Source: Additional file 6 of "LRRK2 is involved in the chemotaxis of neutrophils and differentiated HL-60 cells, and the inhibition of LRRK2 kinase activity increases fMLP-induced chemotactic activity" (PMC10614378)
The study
The authors test whether the kinase LRRK2 has a role in neutrophil chemotaxis, using mouse neutrophils and dHL-60 cells (human HL-60 cells made neutrophil-like by 4 days in DMSO). They use gene knockout, knockdown and the LRRK2 kinase inhibitor MLi-2.

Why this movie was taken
It is the no-inhibitor control, paired with a movie of cells given 30 nM MLi-2. In the matching experiment, controls received 0.1% DMSO vehicle. Cells attached to a coverslip were mounted on a Dunn chamber with 10 nM fMLP, a chemoattractant, in the outer well. Single panel, inverted microscope, no fluorescent marker. Coloured dots and lines are tracks of individual cells added by software; only some cells are tracked, and the colours apparently just tell tracks apart. The methods give one image every 15 s for 30 min, which fits the 120 frames. No clock or scale bar is printed, and which side of the field faces the fMLP is not stated.

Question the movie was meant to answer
Without the inhibitor, how do dHL-60 cells move when exposed to an fMLP gradient, in speed and in direction?

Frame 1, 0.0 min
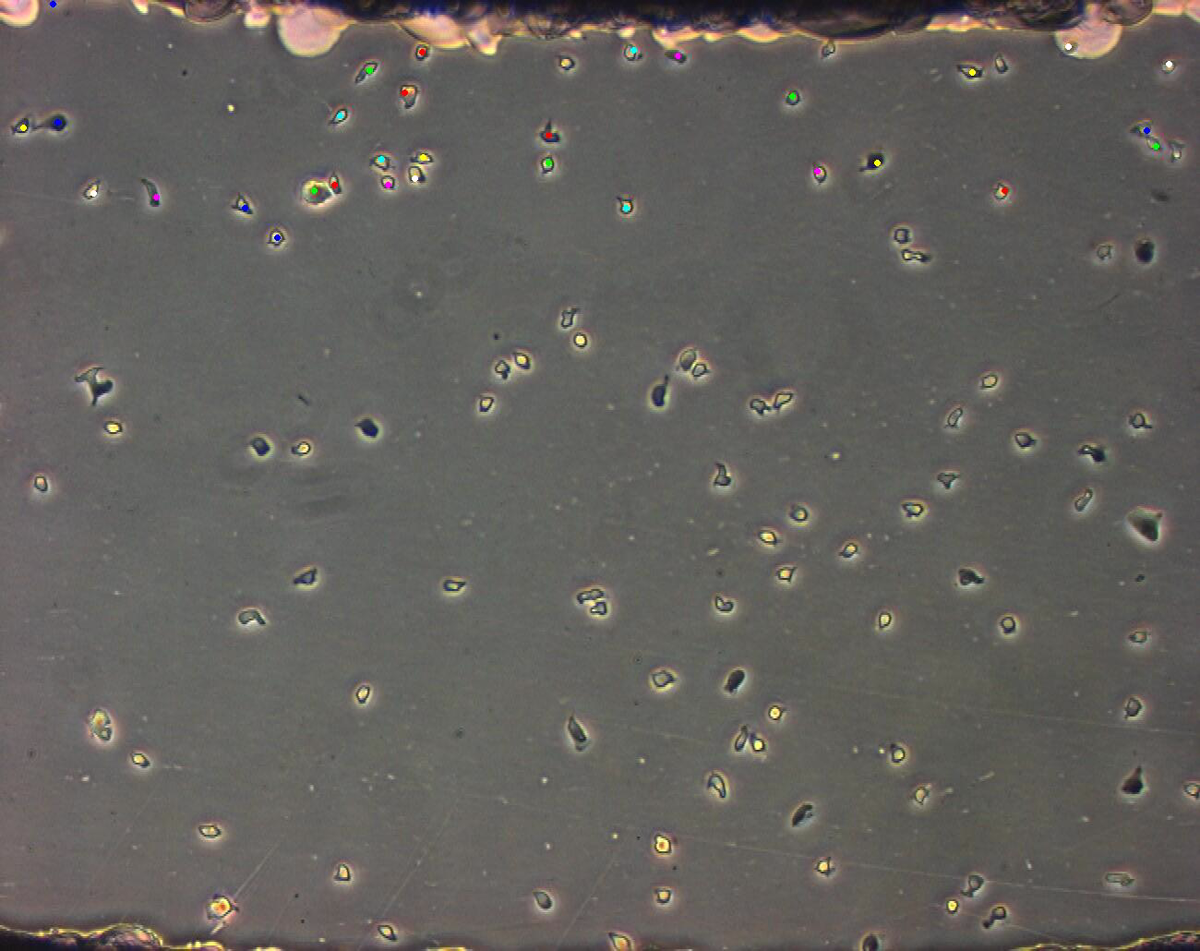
These are dHL-60 cells, human neutrophil-like cells, attached to the coverslip over what is probably the bridge of the Dunn chamber, whose two rims border the field. fMLP diffusing from the outer well should build a gradient across this strip. In neutrophils generally, fMLP binds the receptor FPR1, and Gi signalling releases Gβγ, which activates PI3K and Rac. Arp2/3-driven actin then pushes out a leading edge, while RhoA and myosin II contract the rear. Slightly higher receptor occupancy on one side biases where the front forms, so the cell steers up-gradient. LRRK2, known elsewhere to phosphorylate Rab GTPases, is the kinase in question. Here it is uninhibited, so this movie sets the baseline for speed and direction.

The population is already heterogeneous. Many cells are polarized, drawn out or wedge-shaped with a narrow projection that could be a tail, while others are compact and phase-bright, probably rounder and less spread. A few are dark and broader, consistent with flatter spreading. Their long axes point in different directions, so no shared orientation is evident yet. Polarity alone does not prove gradient sensing, because uniform fMLP also polarizes these cells. The tracked cells all lie near one rim; only displacement over time will show whether they migrate, and which way.

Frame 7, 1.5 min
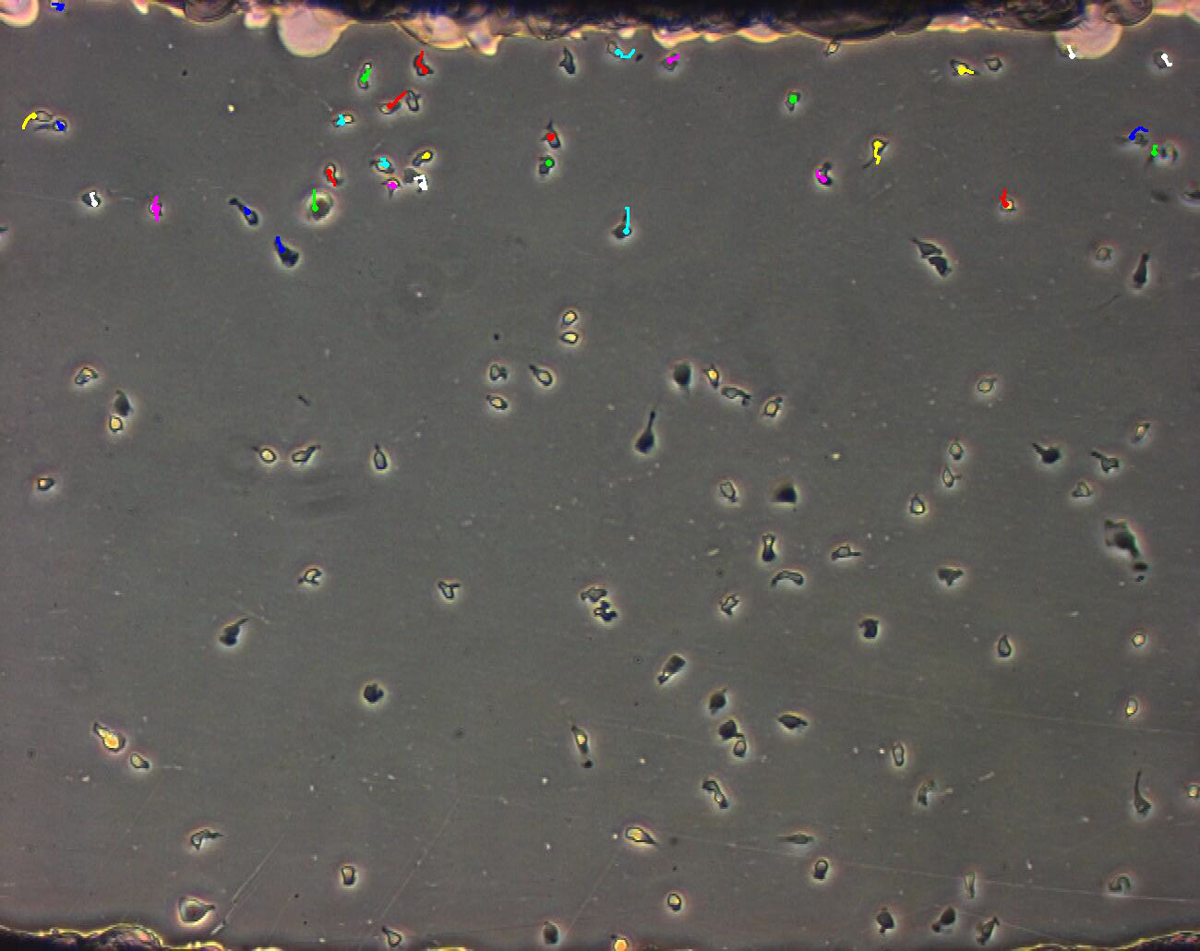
The cells are crawling and remodelling within seconds, so receptor-driven actin assembly and rear contraction are evidently active without the inhibitor. Several have advanced about a body length or more in 1.5 min, while others have barely left their starting point. In the middle of the field, one strongly polarized cell moves away from the tracked rim, broad end leading and a long narrow tail behind, which supports reading such projections as uropods, probably pulled in by RhoA and myosin II.

The compact and flat forms are not fixed classes. Some phase-bright cells flatten into dark, broad shapes over a few frames, probably as Rac and Arp2/3 spread a lamellipod, while some dark cells become compact again.

Many of the clearest displacements run away from the tracked rim toward the opposite one, but other cells go sideways or back, and several hardly move. This hints at a bias, with fMLP possibly higher on the far side, but tracks this short cannot separate chemotaxis from random migration.

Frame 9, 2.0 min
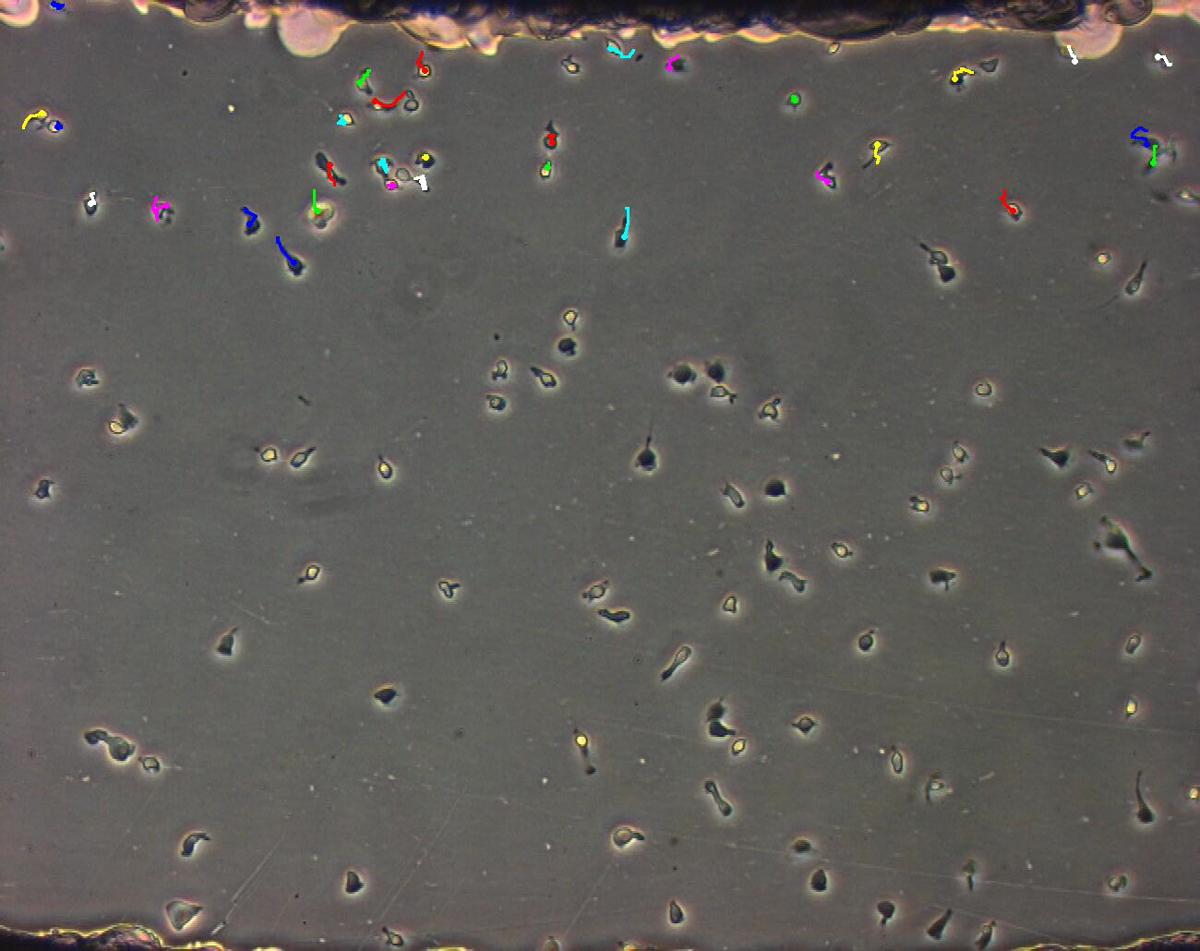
The bias away from the tracked rim now looks broader. Untracked cells in the middle and near the opposite rim also step toward that far rim, many with the broad end leading, while debris on the glass stays put, so this is migration and not drift. If it persists, it would fit higher fMLP on that side, though a cell with its tail toward the far rim edges the other way and several barely move.

The strongly polarized mid-field cell advances about half a body length in 30 s. Its body rounds up and its tail thins to a thread that follows it, probably as myosin II retracts the rear while the tip still adheres.

Protrusion is more erratic elsewhere. The lower cell of a close pair turns from phase-bright to dark and spread as it steps toward the far rim, while another cell flattens with little net travel. Lamellipod bursts, probably Rac-driven, therefore do not always yield displacement.

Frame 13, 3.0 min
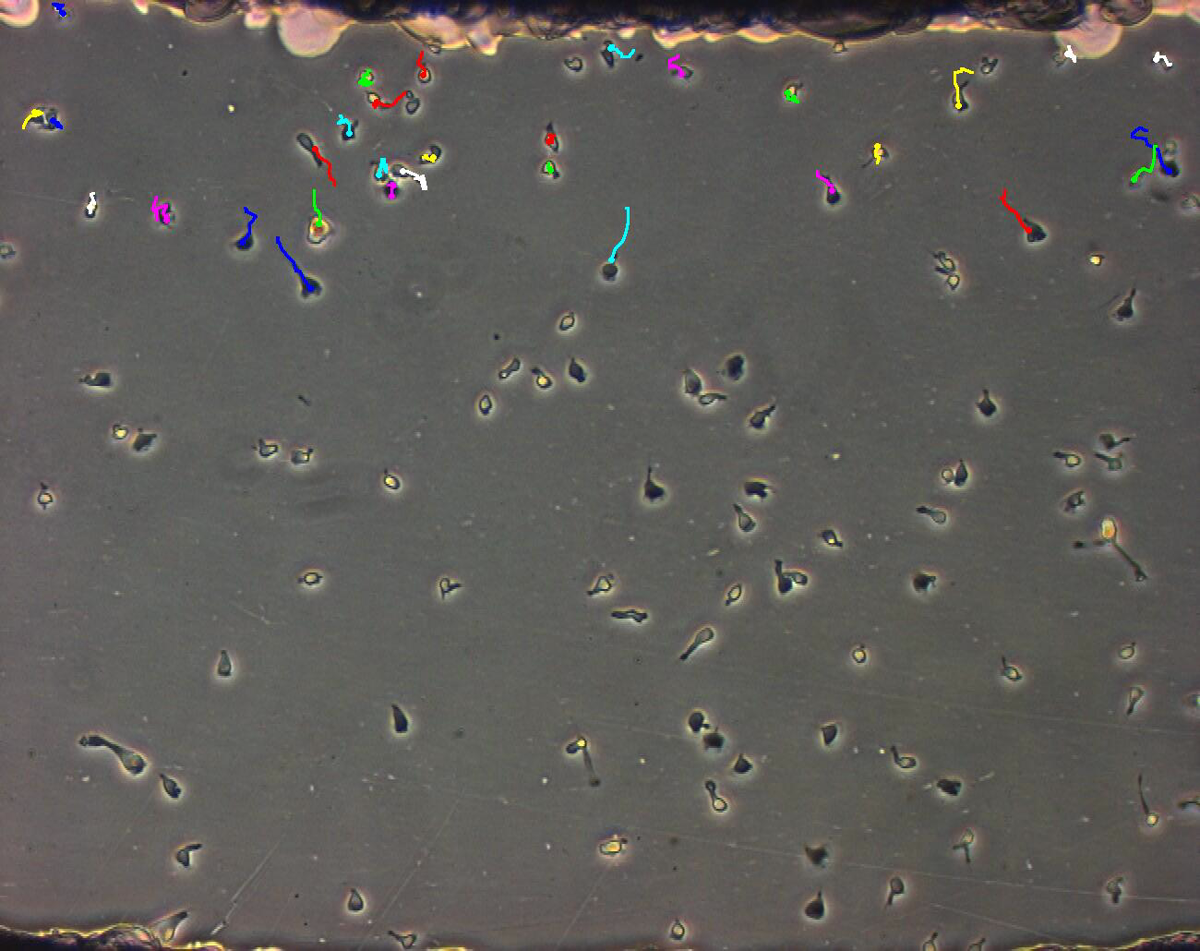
The bias toward the far rim is persisting. The tracked cells with the longest runs keep extending nearly straight paths that way, as expected if a stable front is steered by fMLP. Persistence alone is not gradient sensing, though: one tracked cell reverses toward the near rim, and an elongated mid-field cell with its tail toward the far rim also travels steadily the wrong way.

A round, phase-bright cell beyond the tracked group breaks symmetry in under a minute. It darkens, spreads its broad end toward the far rim and leaves a narrow tail behind. Rac-driven actin at one pole and myosin II at the other probably set this up, and the axis it chose fits the proposed gradient.

Other cells change shape without getting far. One rounds up and then spreads again almost in place. A very large cell draws its body into a bright, compact mass while two thin processes remain stretched on the glass, probably because contraction outpaces adhesion release.

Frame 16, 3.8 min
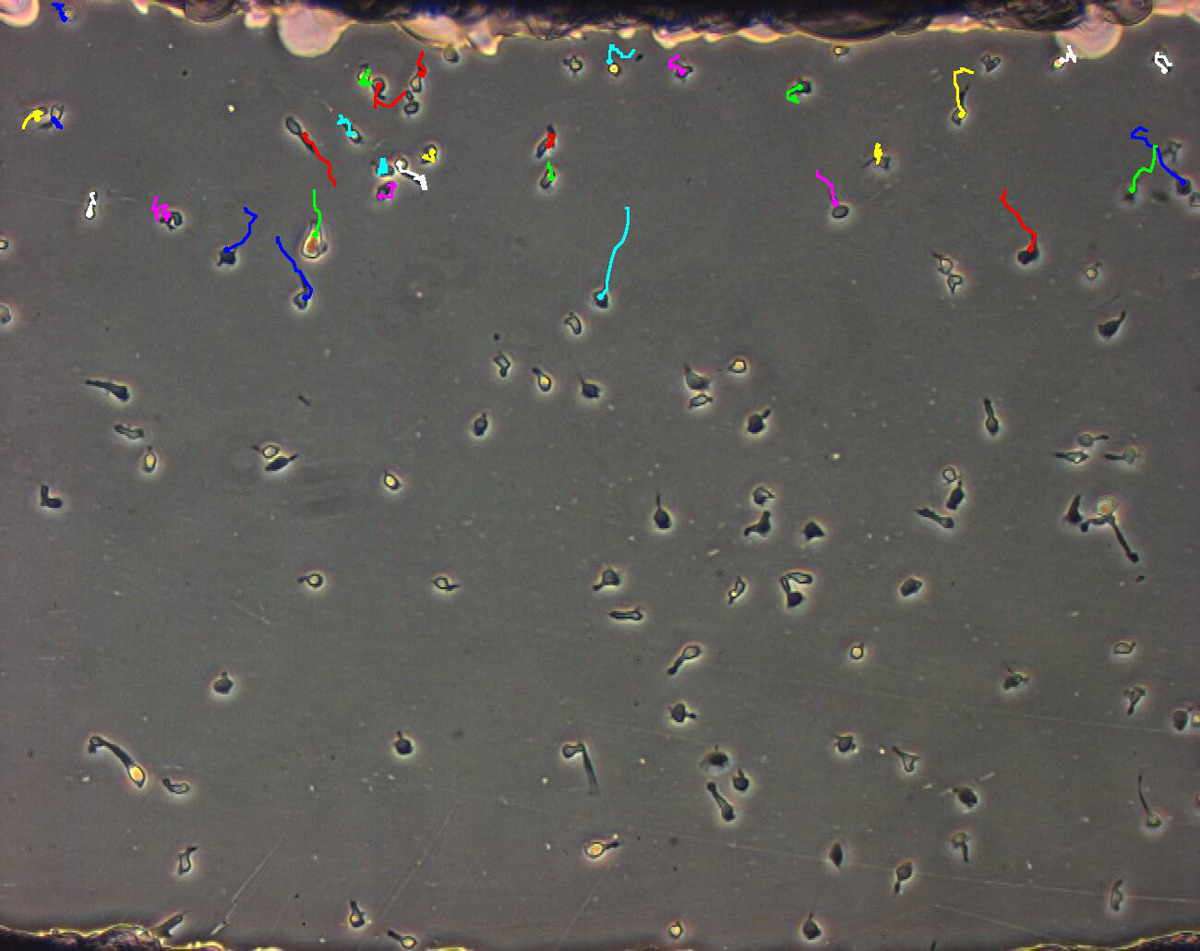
The bias toward the far rim holds, but cells keep correcting their course. The tracked cell with the long central path and the polarized mid-field cell both continue nearly straight toward that rim. A tracked runner on the other side bends from a diagonal into the same direction, as steering up an fMLP gradient would predict. Another tracked runner slows and rounds up.

A shared gradient does not dictate every step. Of two touching dark cells near the far rim, one moves toward that rim while the other goes off sideways and back. A compact cell flattens within 15 s and then slides sideways.

The elongated mid-field cell that had been travelling the wrong way now reverses and advances toward the far rim narrow end first, without rebuilding a broad front there. A narrow projection is therefore not always a uropod; here it may serve as a slender front, or the body may be drawn toward it.

The very large cell pulls in its longer process, whose tip shortens toward the body, suggesting adhesions finally releasing under probable myosin II tension.

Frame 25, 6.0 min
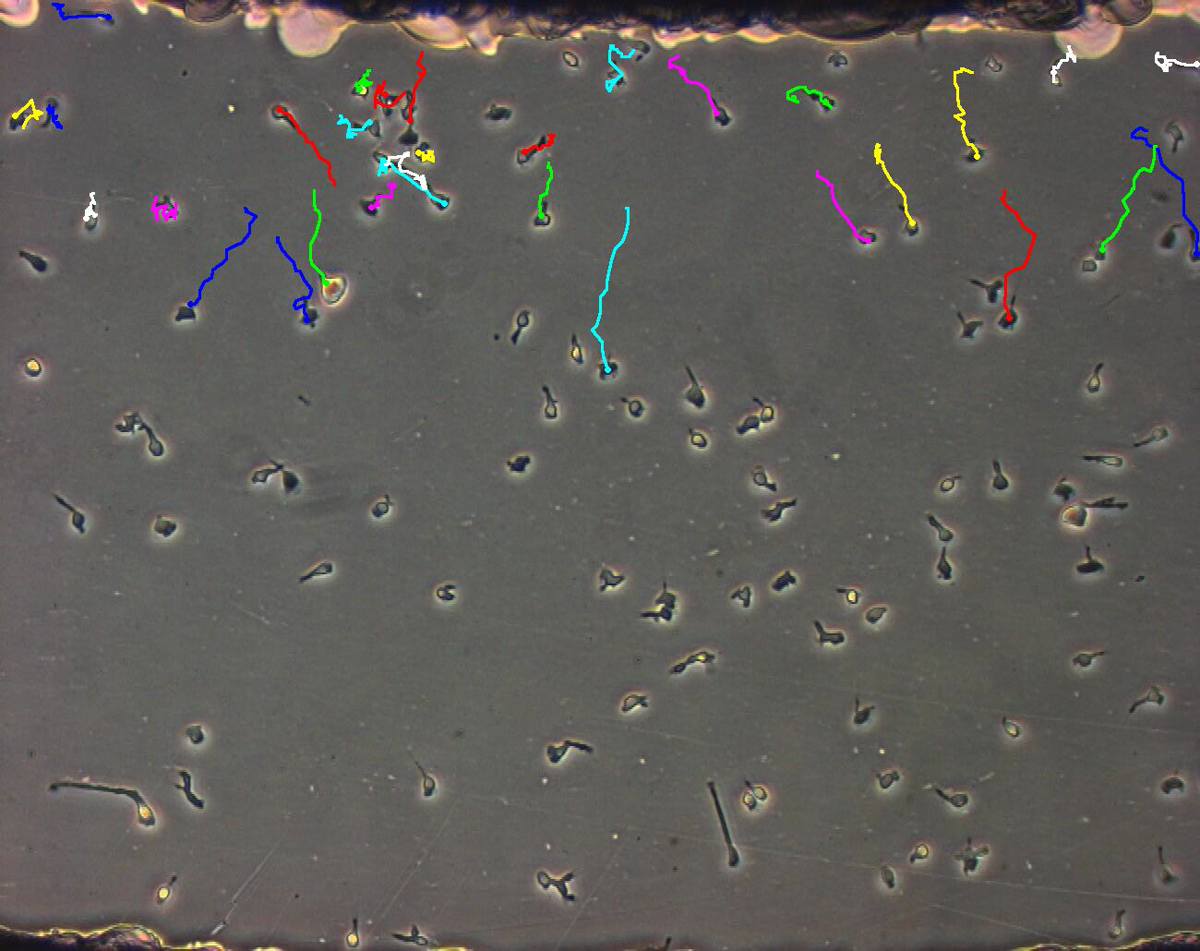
The population is becoming more uniformly directed as cells that had mostly jittered near the tracked rim begin to run. Three of them commit to paths toward the far rim within about two minutes. This could mean the fMLP gradient is still building and only now gives these cells a usable difference in receptor occupancy, though delayed spontaneous polarization would look similar. The established central runner adds roughly three body lengths, with one slight turn, so its front steers without being rebuilt. Other tracked cells still circle or wander within a small area, and one still creeps back toward the near rim.

Rear release now appears limiting in some cells. Near the far rim, one cell's front advances while its rear stays put, drawing it into a long rod, probably because adhesion there outlasts myosin II pull. A larger cell also lengthens, but its distal tip moves sideways as its body advances, suggesting a competing protrusion rather than a stuck tail. The very large cell turns itself around: its processes first shorten, then its bright body swings to the far-rim side of them, and a forked process is left trailing to one side. Its former projection has become something like a tail, so the cell has repolarized without fully withdrawing it.

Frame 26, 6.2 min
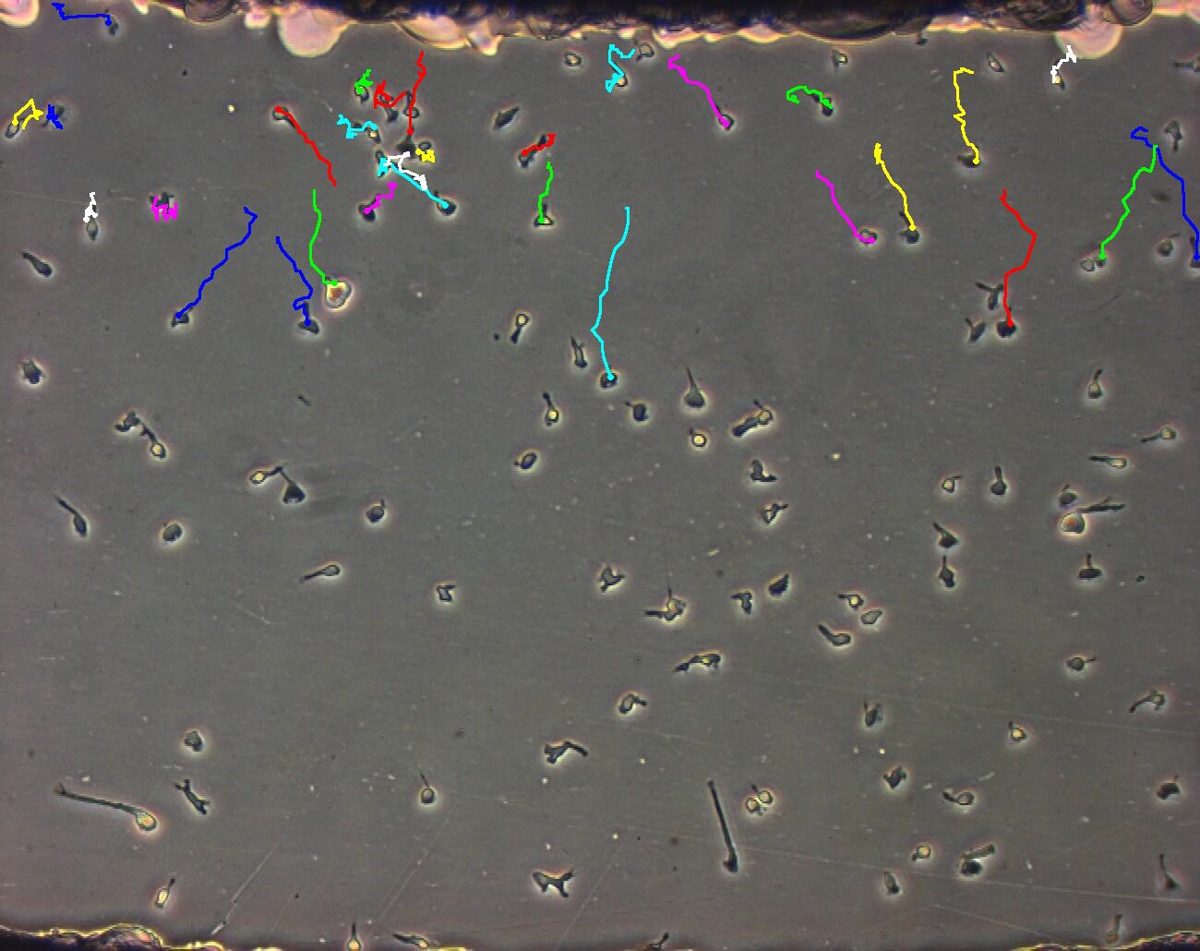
The cells are rebuilding their fronts faster than they travel. In 15 s the central runner and several other tracked cells add only about half a body length or less, mostly toward the far rim, so the bias persists but this step adds little new evidence for it.

Shape turnover goes both ways. A round, phase-bright cell near one side of the field flattens and darkens, and a mid-field cell with a short tail spreads into a bent, dark form, while another spread cell draws up into a compact, brighter body. This probably reflects Rac-driven protrusion competing with myosin II contraction in each cell. Two neighbouring tailed cells step toward the far rim, but another slides sideways.

The rod-like cell's front inches forward while its rear tip stays put, supporting delayed rear release. The larger long cell's curved process straightens as its tip shifts slightly toward the body, consistent with tension along it, which weakens my competing-protrusion reading.

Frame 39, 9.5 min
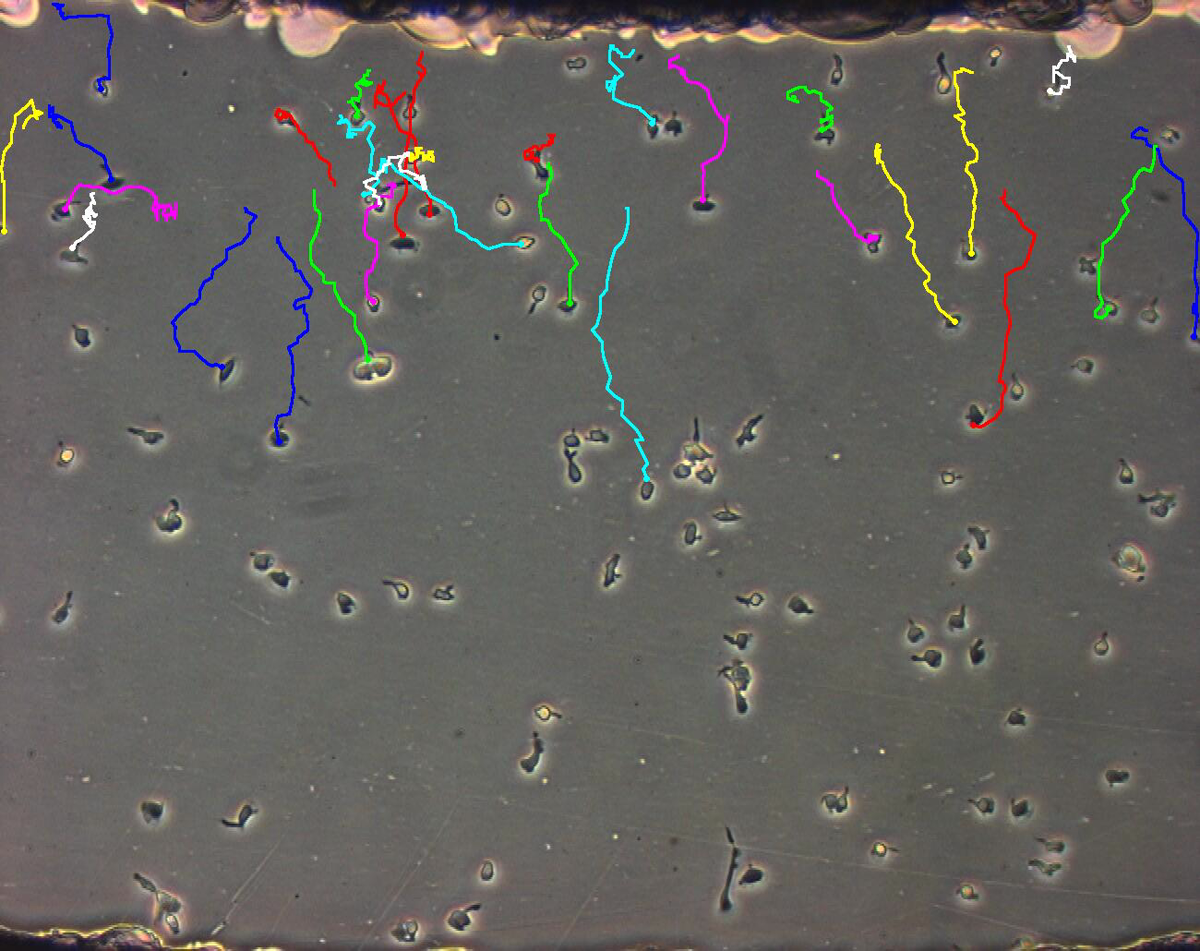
The cells are now moving as a population toward the far rim, and more of the formerly jittering ones have joined. Several in the crowded group near the tracked rim broke out of their loops and ran that way, while the central runner added roughly four to five body lengths at a fairly steady pace. The cells have also sped up: the typical tracked cell now covers about one and a half body lengths per minute, against less than one in the first 3 min, and about six in seven clear steps, tracked or not, point toward the far-rim side. Recruitment continuing over minutes still fits either a strengthening fMLP gradient or delayed polarization. Shared direction across differently placed cells argues for guidance over random persistence.

Steering remains loose. One runner veers sideways, then curves back on a far-rim course. Another turns sideways at the end of a long straight run, a former jitterer travels mostly sideways, and a few stay put.

Rear release has caught up in both stretched cells. The larger one pulled in much of its long process within about 30 s and moved toward the rim. The rod's rear tip now follows its front, probably through myosin II pulling on loosening adhesions. Mid-field cells also gather in small contacts, perhaps by chance.

